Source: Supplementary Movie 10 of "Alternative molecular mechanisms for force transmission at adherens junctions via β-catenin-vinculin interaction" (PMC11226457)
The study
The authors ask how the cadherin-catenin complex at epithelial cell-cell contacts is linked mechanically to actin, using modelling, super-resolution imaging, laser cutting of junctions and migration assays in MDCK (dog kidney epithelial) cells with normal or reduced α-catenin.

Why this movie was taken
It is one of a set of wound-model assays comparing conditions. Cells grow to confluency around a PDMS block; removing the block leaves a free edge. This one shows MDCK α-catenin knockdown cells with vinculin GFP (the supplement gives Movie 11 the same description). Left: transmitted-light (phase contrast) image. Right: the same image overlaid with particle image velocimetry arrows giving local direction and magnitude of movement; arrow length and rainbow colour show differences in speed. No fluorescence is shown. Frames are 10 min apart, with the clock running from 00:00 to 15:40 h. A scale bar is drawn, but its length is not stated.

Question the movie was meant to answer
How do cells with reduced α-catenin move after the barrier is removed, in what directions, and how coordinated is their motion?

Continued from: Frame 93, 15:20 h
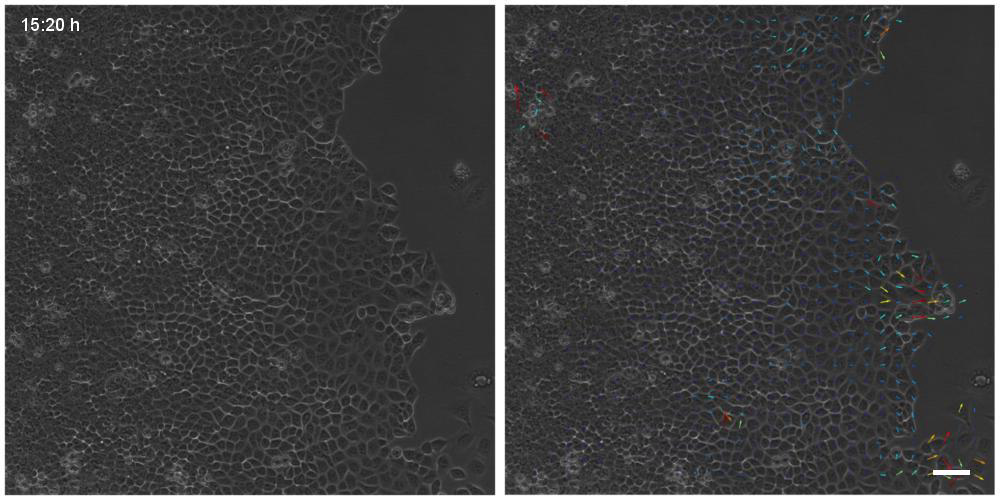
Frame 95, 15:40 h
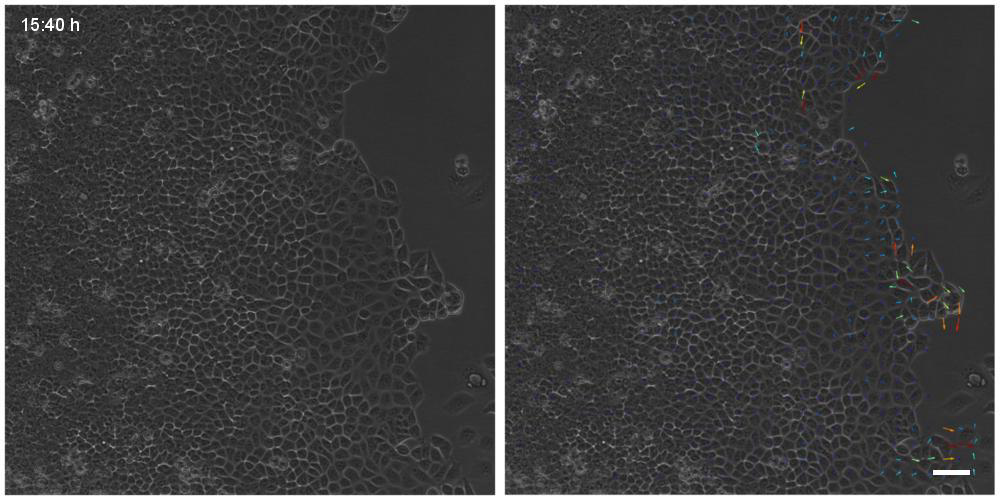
The knockdown sheet ends with agreement breaking down locally at its leading point. Until 15:30 followers converged on the shoulder tip and moved outward with it. By 15:40 that agreement had gone: tip cells headed sideways along the front, upper-flank cells the opposite way, and some cells at the base backward, while the dense interior stayed slow. The tip gained less than one cell diameter, so gathering followers did not secure further advance. Residual junctions may align neighbours without holding a shared heading at the front, although unsynchronized crawling would look similar.

Below the lowest lobe, coupling improved: the gapped cells moved outward together at 15:30, and the cleft separating them from the lobe has largely closed. The recess hardly advanced. In the free space, a rounded cell became two apposed round bodies, probably dividing.

Over the whole movie, these cells stay capable of collective advance and contact repair. Followers drift outward fairly steadily, while coordination fails mainly among the leaders, which often separate. How much of this is due to lost α-catenin requires the control movies.

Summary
In MDCK epithelium, cadherin–catenin junctions couple neighbours to actomyosin, so crawling edge cells can pull on followers. With α-catenin reduced, this sheet stayed cohesive and closed space, but unevenly. At 00:00 its border was nearly straight and most cells barely moved. By 01:40 one lobe had become a finger with a broad lamellipodium, and motion spread backward from its tip, with many rows converging on it between 02:30 and 03:10. From about 04:00 followers drifted outward fairly steadily, at roughly 0.5–1.2 cell diameters per hour, with a stronger stream toward the lowest lobe that peaked at 05:40 and eased by 07:50. The finger's tip cells broke away by 05:00, one divided at 05:50, and the group regained contact around 06:00, parted at 06:40 and touched again by 07:00–07:10. From 08:20 followers increasingly filled the notches, a chain bridged finger and shoulder around 10:20, and the enclosed hole had closed by 11:20. By 15:40 the front was more continuous and on average about 19 cell diameters ahead, with headings at the edge still mixed. Residual junctions probably transmit pull; parallel crawling remains an alternative.

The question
The knockdown cells move mainly outward into the free space, fastest near the edge, but by uneven lobes. Within the first few rows about 58% of local movements point within 45° of straight outward and about 14% backward; seven or more rows back, about 75% point outward. Coordination is therefore better among followers than among leaders, which detach at 05:00–05:10 and around 09:00. Several apparent sheet-wide pulses (04:40, 07:40, 11:40, 12:20–12:40, 14:20) are largely shifts of the whole image, and arrows along smooth borders are unreliable. The wild-type control with vinculin-GFP (Movie 9) has a similar spread of directions in the same rows (58% and 12%) but advances less, about 14 cell diameters, and in the sampled frames grows compact, smooth-edged fingers without detached leaders. The clearest contrast is thus in how leaders hold together. With one movie per condition this cannot prove an effect of α-catenin loss, nor show vinculin's role.

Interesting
First, followers drift steadily while leaders are erratic: at 04:40–05:10 the rows at the finger and lowest lobe slowed two- to threefold while cells farther back kept their pace. Leaders' grip may slip without unloading the sheet behind. I am confident of the steady drift, though not of the cause. Traction-force and junction-tension imaging, with a fixed substrate reference and α-catenin rescue, would test this.

Second, leaders separate and rejoin, as at 05:00–06:10 and 09:00–10:00. Contact formation may survive while strength under load fails. I am fairly sure of the rejoining, less so of every break, because thin tethers may be invisible. Imaging E-cadherin and membranes while measuring separation force would test it.

Third, rear cells pack more tightly: their outlines are about a quarter smaller at 11:20 and 15:40 than at 00:00, while front cells are about a quarter larger. Divisions are visible even in detached and free cells, so proliferation may outpace the relief of crowding by migration. I am moderately sure of the packing and unsure of the cause. Nuclear tracking of density and division, with and without a proliferation block, would test it.

